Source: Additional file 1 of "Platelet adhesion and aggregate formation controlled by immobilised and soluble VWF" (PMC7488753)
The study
The authors perfuse human blood or washed platelets through microfluidic channels coated with von Willebrand factor (VWF, a blood protein that binds platelets). They vary the shear rate and the VWF, using wildtype or versions lacking the A1, A2 or A3 domain, either fixed to the surface or dissolved in the perfusate.

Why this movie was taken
It shows the wildtype condition live. The channel floor is coated with wildtype VWF and perfused with citrate-anticoagulated human whole blood supplemented with wildtype VWF. Imaging is label-free reflection interference contrast microscopy (RICM, 63x antiflex objective) in a single greyscale panel. Bright objects in the focal plane are platelets interacting with VWF at the surface; only events directly next to that plane are visible. Shear rate is raised continuously for about the first 35 s, flow is then stopped, and it is restarted from about 37 s at a constant 4000 per second. The printed clock runs from 0 to about 69 s over 310 frames (about 0.22 s per frame on average). Scale bar 50 µm.

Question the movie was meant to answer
How do platelets at the VWF-coated surface behave and arrange themselves as the flow is changed?

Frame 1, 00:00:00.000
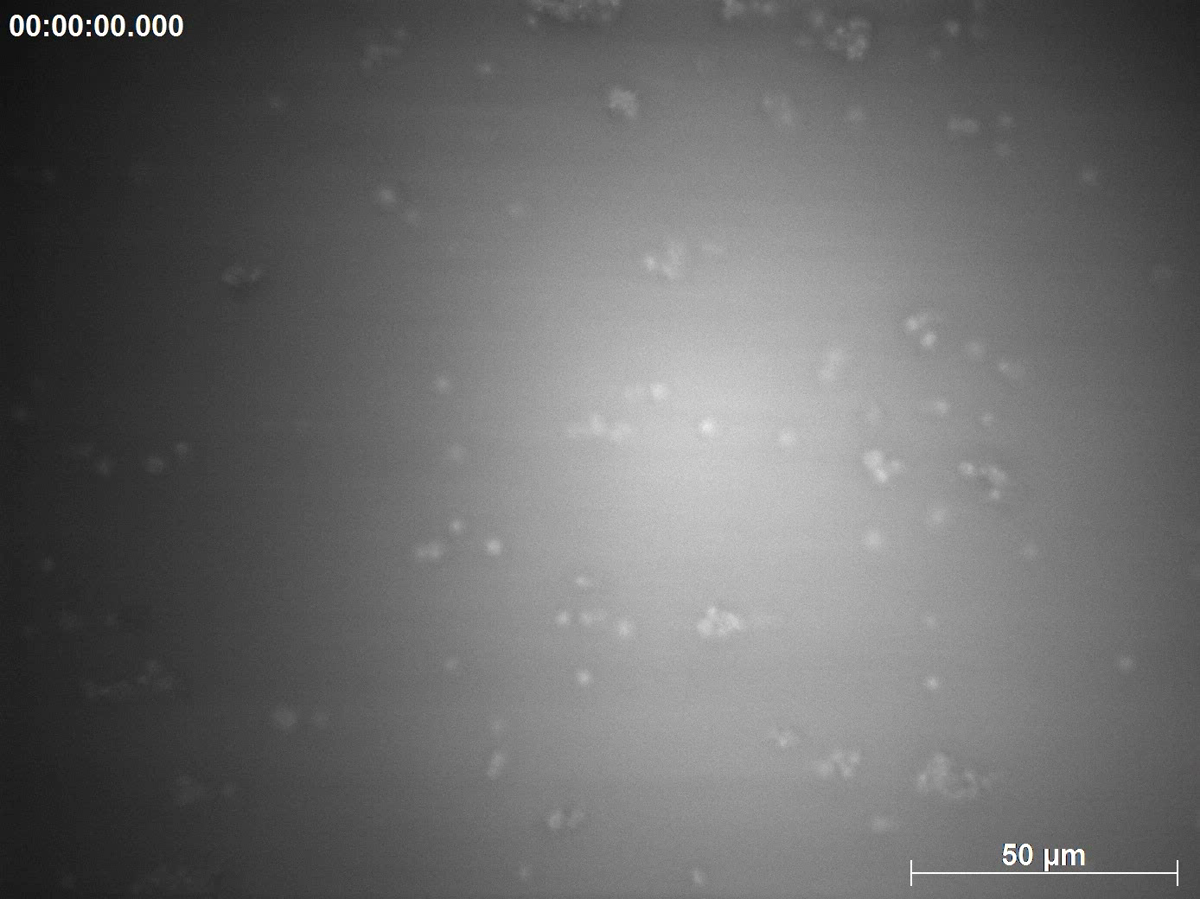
Platelets are meeting a floor coated with VWF, the multimeric protein that catches them where blood flows fast. From other work, VWF stays largely compact at low shear; as shear rises, the multimers stretch and expose their A1 domains, which bind GPIbα on the platelet. These bonds form and break quickly, so platelets can be slowed, tethered or rolled before firmer integrin αIIbβ3 adhesion takes over. Citrate chelates calcium and should weaken that integrin-dependent step, which leaves the A1–GPIbα contact more exposed. Red cells also matter, because in flowing blood they push platelets toward the wall. Dissolved VWF can add to the surface coat and bridge platelets to one another. The shear ramp, the stop and the restart at 4000 per second test how far these interactions depend on force and whether they reverse.

At the outset the surface is sparsely occupied. Single platelets, about 3 µm across, lie among clusters of a few to perhaps a dozen cells, up to roughly 15 µm wide, so some platelet–platelet association already exists. Their differing sharpness suggests that some sit closer to the VWF coat than others, or are moving. One frame cannot tell rolling from firm adhesion, and no long platelet strings are evident.

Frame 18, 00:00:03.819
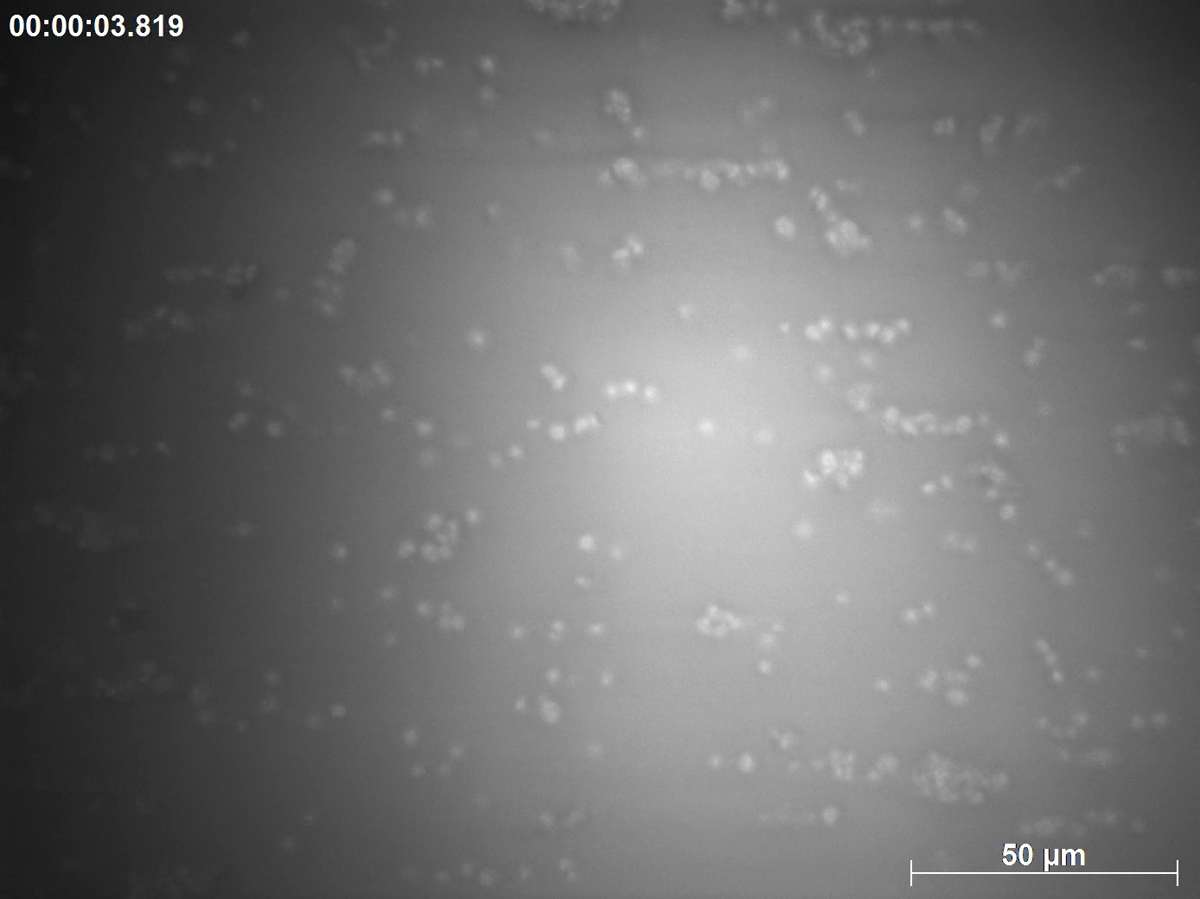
Platelet capture is now outpacing release: within four seconds the coated floor holds roughly twice as many platelets or more, and they are arranging themselves into strings along a common axis, presumably that of flow. The longest grows from a few platelets to about 35 µm. Its one end stays nearly fixed while platelets join at the other, until it reaches a neighbouring cluster. Rising shear is probably stretching surface and dissolved VWF, exposing A1 sites in line with flow, though VWF itself is not visible. Secondary capture next to already bound platelets could also build such rows.

Attachment strength differs between cells. One isolated platelet and one compact cluster stay in place, while other clusters creep about 8–10 µm in the direction of string growth, 2–3 µm/s, changing shape as they go. That suggests flow runs this way and fits rolling or sliding on short-lived A1–GPIbα bonds, with loosely joined platelets rearranging within the clusters.

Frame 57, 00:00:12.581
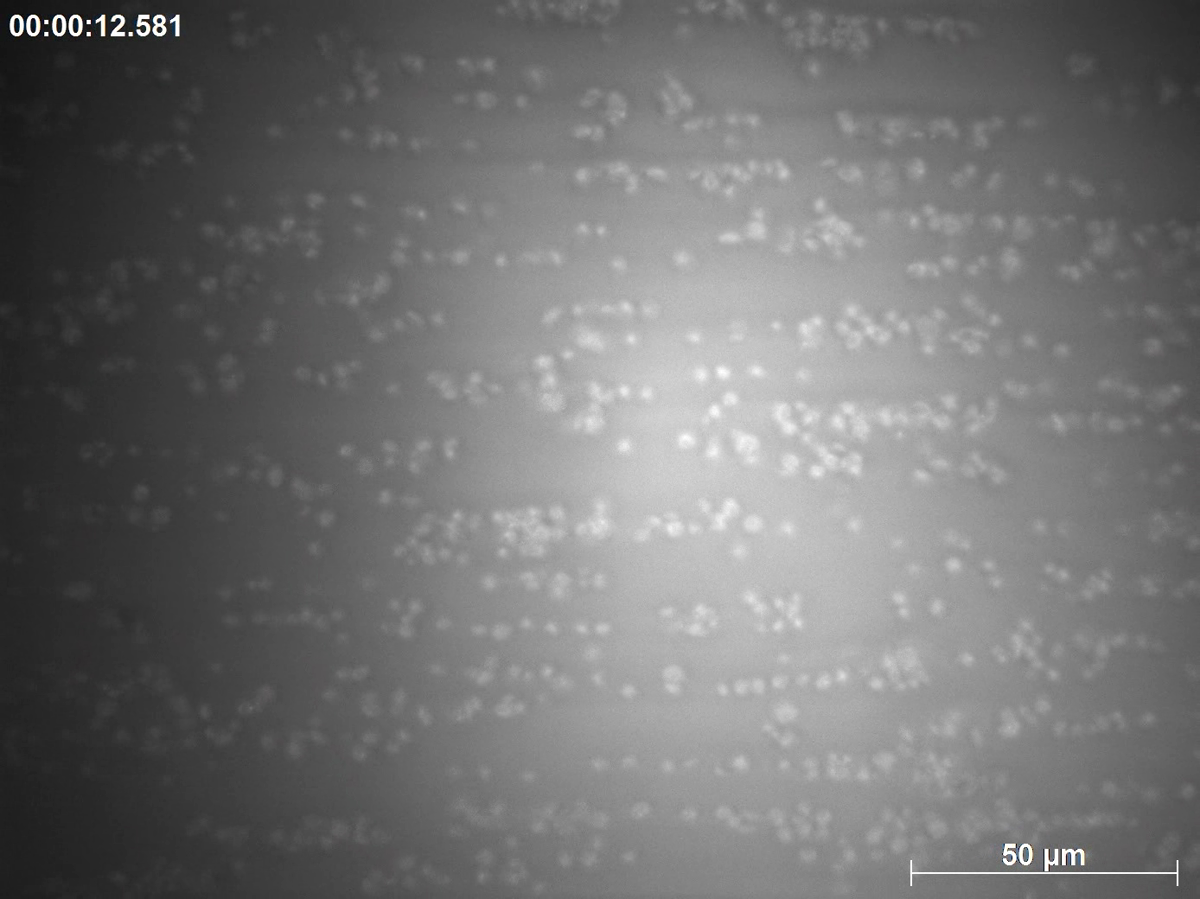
Platelet capture keeps outpacing release as shear climbs, and the scattered strings have become a dense array of parallel, flow-aligned rows across the coated floor. Cell number has risen roughly two- to threefold, without an obvious plateau. Release also comes in a burst: between 7.4 and 7.6 s, around 30 more platelets than usual leave within one frame interval. A loose, oblique aggregate of about 20 cells, gathered by 6.7 s, loses more than half of them, and neighbours upstream go too. Linked platelets can therefore leave together early in the ramp, while others land nearby.

Bound platelets are also being pulled along the rows. A three-cell row lengthened from about 6 to 9 µm with one end cell nearly fixed, and a compact cluster drifted about 4 µm, near 0.5 µm/s, slower than the earlier creep. Many row members sit apart rather than touching, so unseen links, probably stretched VWF strands or membrane tethers, may hold them in line. Separate captures along aligned surface VWF would look similar. The platelets remain individually resolved, with no clear spreading, which fits reversible A1–GPIbα contacts better than firm integrin adhesion.

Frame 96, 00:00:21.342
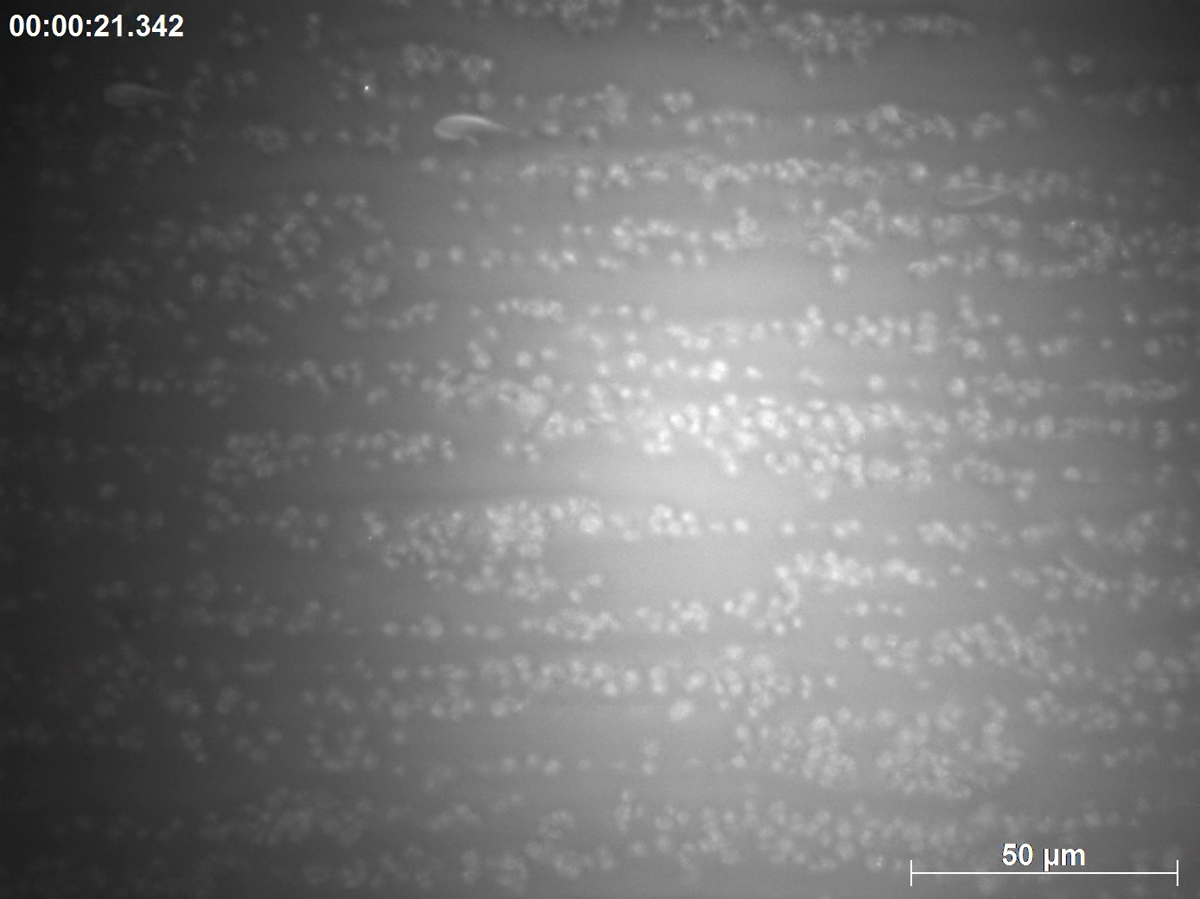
Platelet capture still outpaces release, and the single-file rows are widening into bands several cells across, with some neighbouring strings merging. Platelets are therefore probably recruited by bound platelets, with dissolved VWF bridging A1 to GPIbα, as well as by the coated floor. A loose aggregate that began gathering around 15 s now covers roughly 50 by 15 µm. Its softer outline may mean that some cells lie above the contact plane.

These assemblies remain mobile. One central group creeps about 9 µm at roughly 1 µm/s, loosening and regrouping on the way, while nearby cells barely move. Individual platelets stay distinct, so a fluid, bond-exchanging aggregate still fits better than a consolidated thrombus.

Larger teardrop-shaped cells appear at 13.7–14.2 s. The clearest, about 14 µm long, then stays put, while a fainter one slips roughly 12 µm downstream before it slows. They are probably red cells snagged at one point and stretched by flow, the fainter one on a weaker hold. Their tapered ends point upstream, as tethers should, which supports the flow direction inferred from platelet drift.

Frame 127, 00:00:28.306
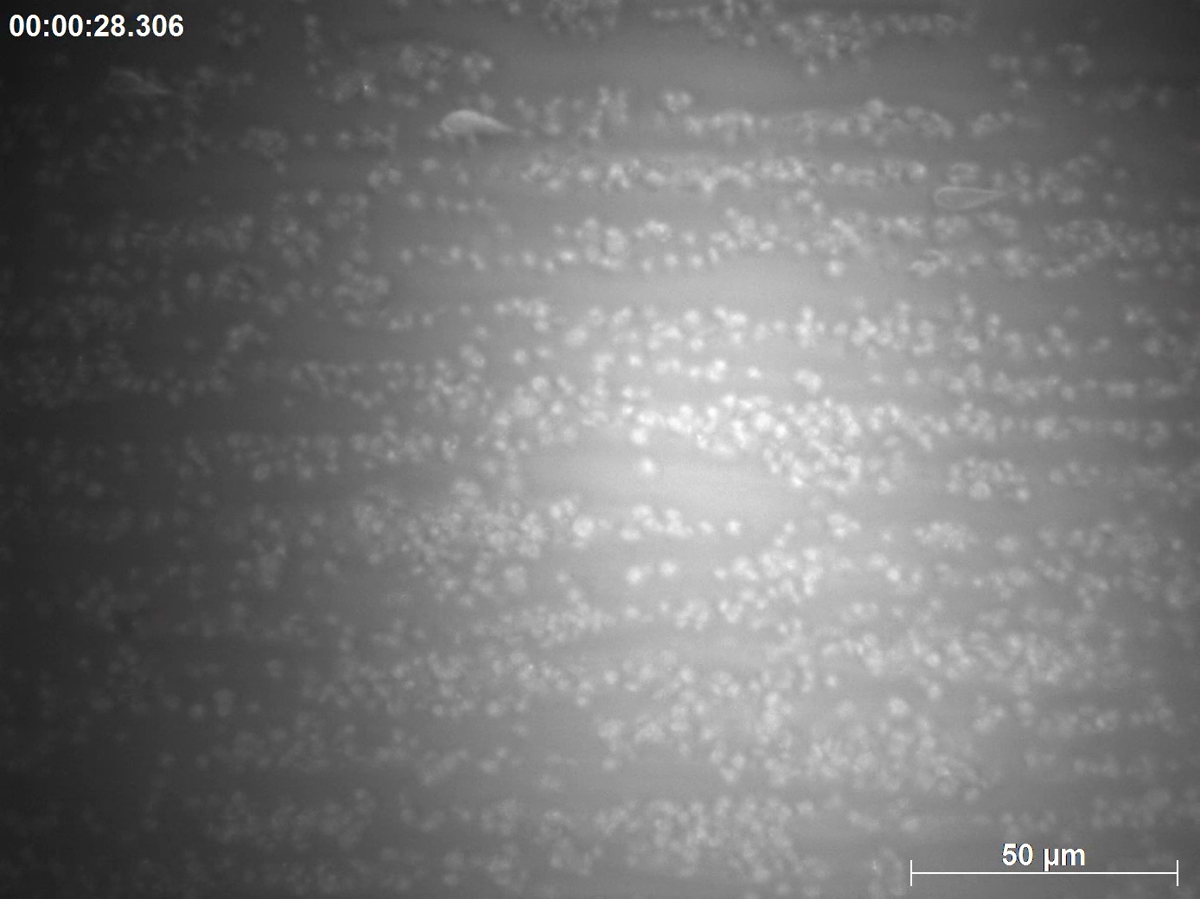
The bound platelets now seem to be redistributing more than accumulating: net gain looks modest beside the earlier surge, while rows in one half of the field loosen and fuse into a broad, patchy network. Capture and release may be nearing balance, although platelets above the contact plane would be missed.

Rising drag probably breaks A1–GPIbα bonds that then re-form nearby. A hooked string joining two rows folds into a compact cluster as it creeps roughly 8–10 µm downstream, a little over 1 µm/s, and a few platelets appear in the previously empty gap ahead of it. The large loose aggregate also spreads downstream and blends with a neighbouring row, its softer outline still suggesting several layers. Meanwhile the dense central band hardly moves, so anchorage differs between assemblies, perhaps with the number of VWF links.

Two teardrop cells keep their tapered ends almost fixed, consistent with tethering that survives the rising shear. No platelet spreading or wholesale detachment is evident.

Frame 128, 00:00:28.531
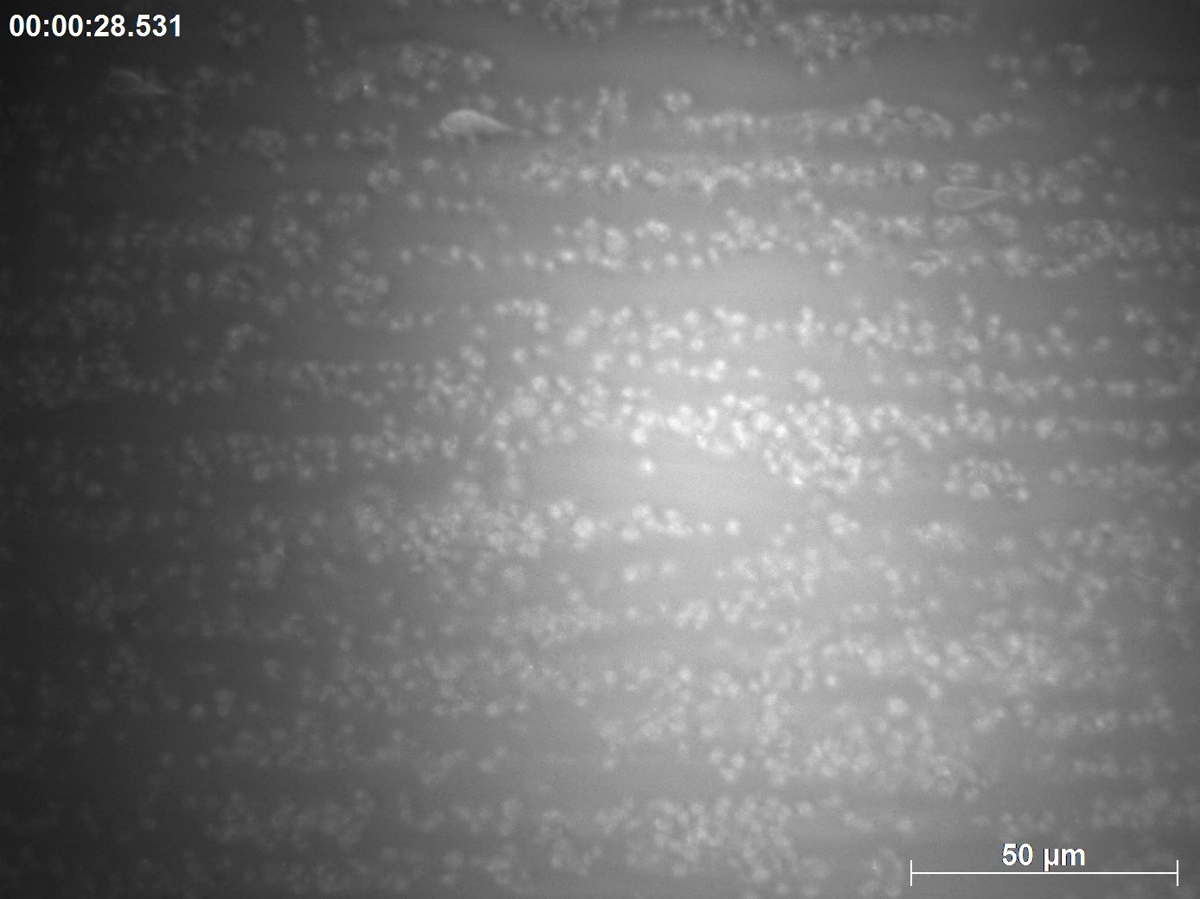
The platelets mostly hold their places over this quarter of a second: single cells, row members and the dense central band keep their neighbours, and I see no clear capture, release or string break. At the roughly 1 µm/s creep seen earlier, a cluster would move only about 0.2 µm, so this stillness does not mean that adhesion has become firm.

It does show that these platelets are restrained. A free platelet beside the wall at a shear rate of 1000 per second or more should move at about a millimetre per second and cross the field between frames. Many A1–GPIbα bonds sharing the load could hold a cell nearly still while individual bonds turn over, though that exchange is not visible.

One side of the array is changing, however. Below the central band, platelet contrast falls together by about a tenth while the other side loses almost none, so a focus or lamp change over the whole field explains it poorly. These cells may be starting to lift from the contact plane, or an aggregate or crowded red cells may be passing close above them.

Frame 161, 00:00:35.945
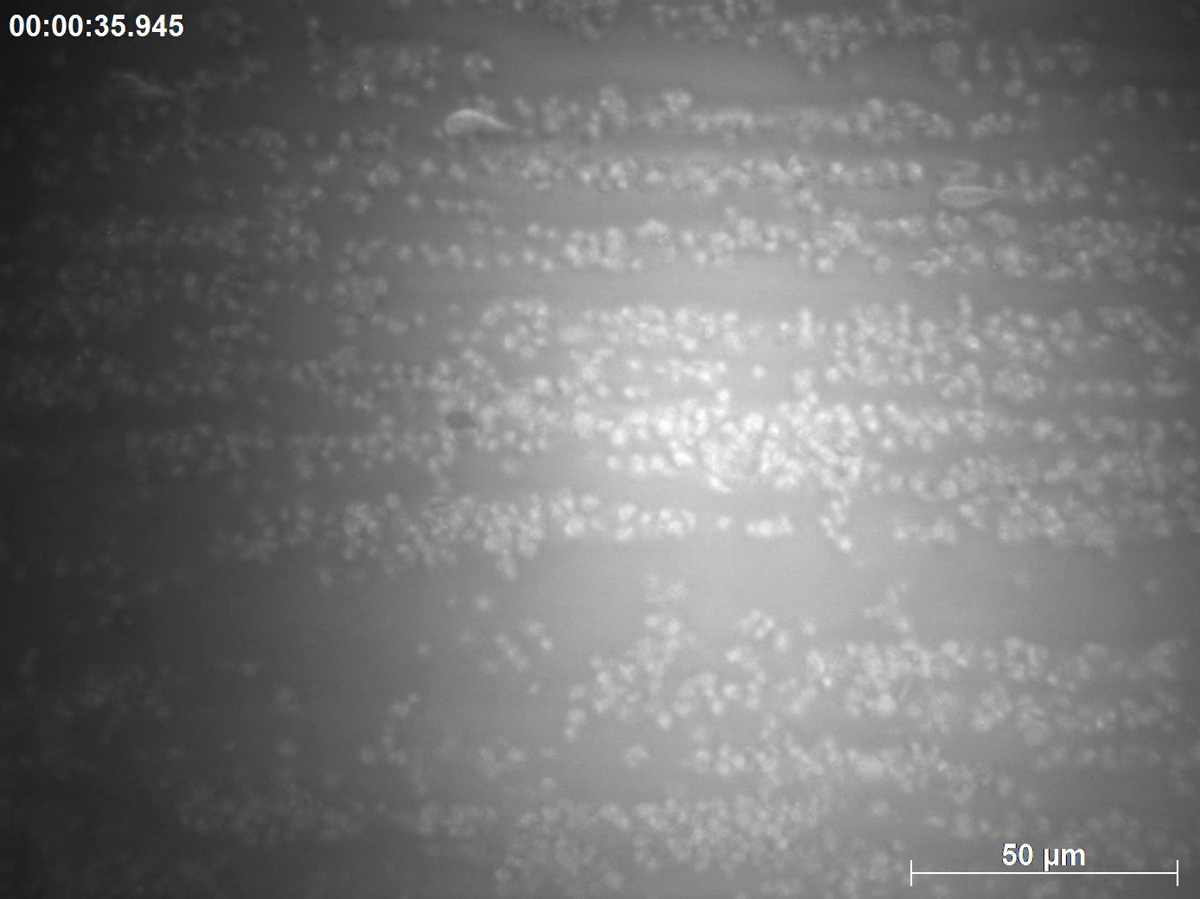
Bound platelets are now being lost collectively: release outpaces capture on one side of the field, whereas rows on the other hold or thicken. A broad sheet, of the order of 150 platelets, leaves the contact plane within about 0.2 s of the previous frame. At 34.4–34.6 s a second, similar loss takes the long row just downstream of the resulting gap and a loose group just upstream of it. Both losses precede the planned stop, so they belong to the ramp.

Each loss is preceded, one frame earlier, by dimming of the platelets over that region. They may lift slightly before leaving, or a mass passing just above the floor may carry them away; no such mass is resolved. Otherwise cooperative failure fits: when a few A1–GPIbα anchors give way, the load passes to the others and linked platelets go together. Loose, multilayered assemblies would carry more drag per anchor.

One small cluster creeps more than 12 µm downstream at a few µm/s before dispersing. Meanwhile the central band becomes denser, by new capture or by catching released cells. The teardrop cells remain stretched, showing no clear relaxation from a flow stop yet.

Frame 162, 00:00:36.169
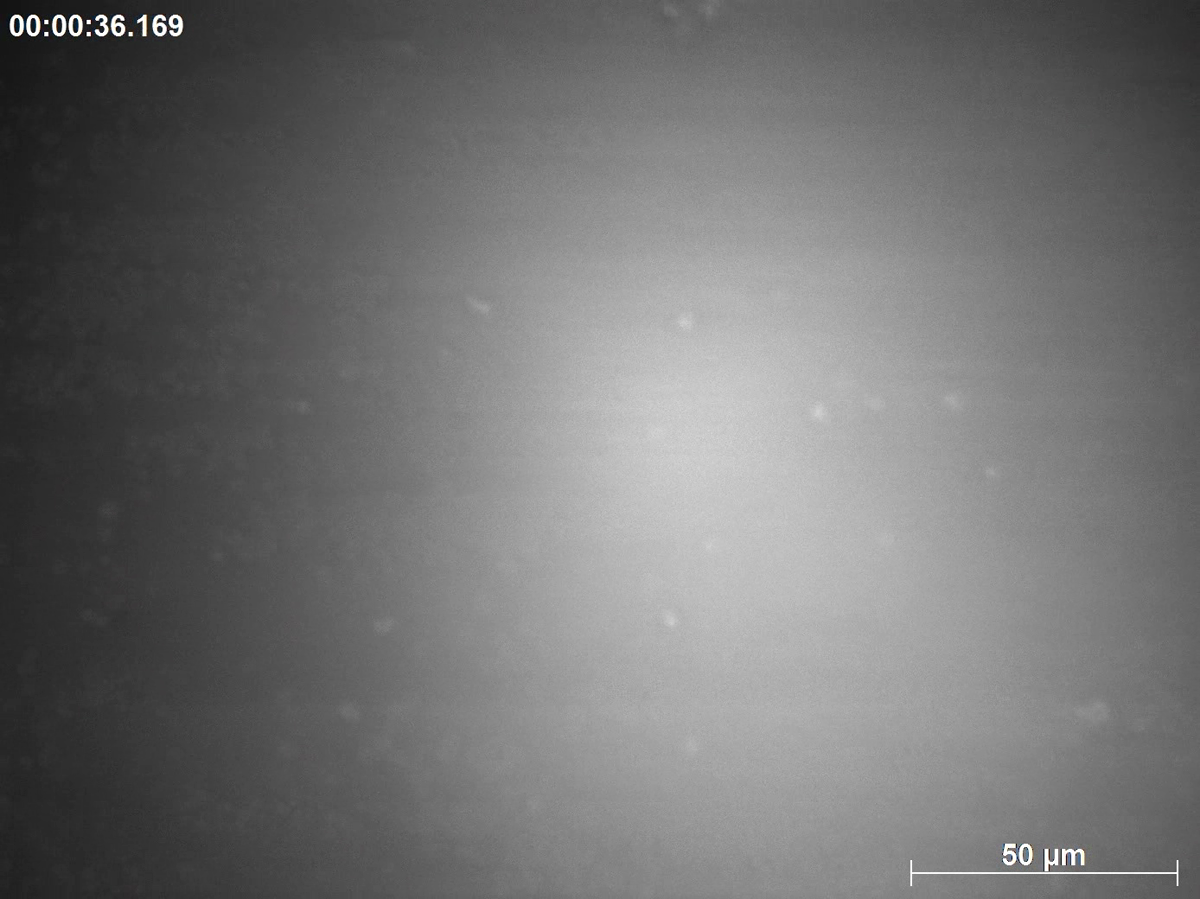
Nearly every platelet leaves the contact plane together, within about 0.2 s, at roughly the planned flow stop. Well over a thousand platelets in rows give way to some twenty scattered cells and small groups. The dense central band and the tethered teardrop cells go too, so weak and strong anchorage fail alike, unlike the earlier patchwise losses.

A shared cause is therefore likely. In single-molecule work, stopping flow lets stretched VWF recoil quickly and GPIbα dissociates at 23 per second or faster [PMC5567343], quick enough for this loss. VWF is not visible here, so that mechanism is inferred. The absence of visible spreading fits weak integrin backup.

Bond release alone would not remove the cells: in still blood a freed platelet would diffuse well under 1 µm in this time. The background is still smooth, however, as when red cells are too fast to resolve, so blood was probably still moving and could sweep them away. The cells now on the floor rarely sit where platelets were a moment before, about as often as chance would give, so few if any kept their exact places. Defocus alone would not rearrange them. The faint rows lingering at the downstream edge match the previous frame exactly and are probably a leftover of that image.

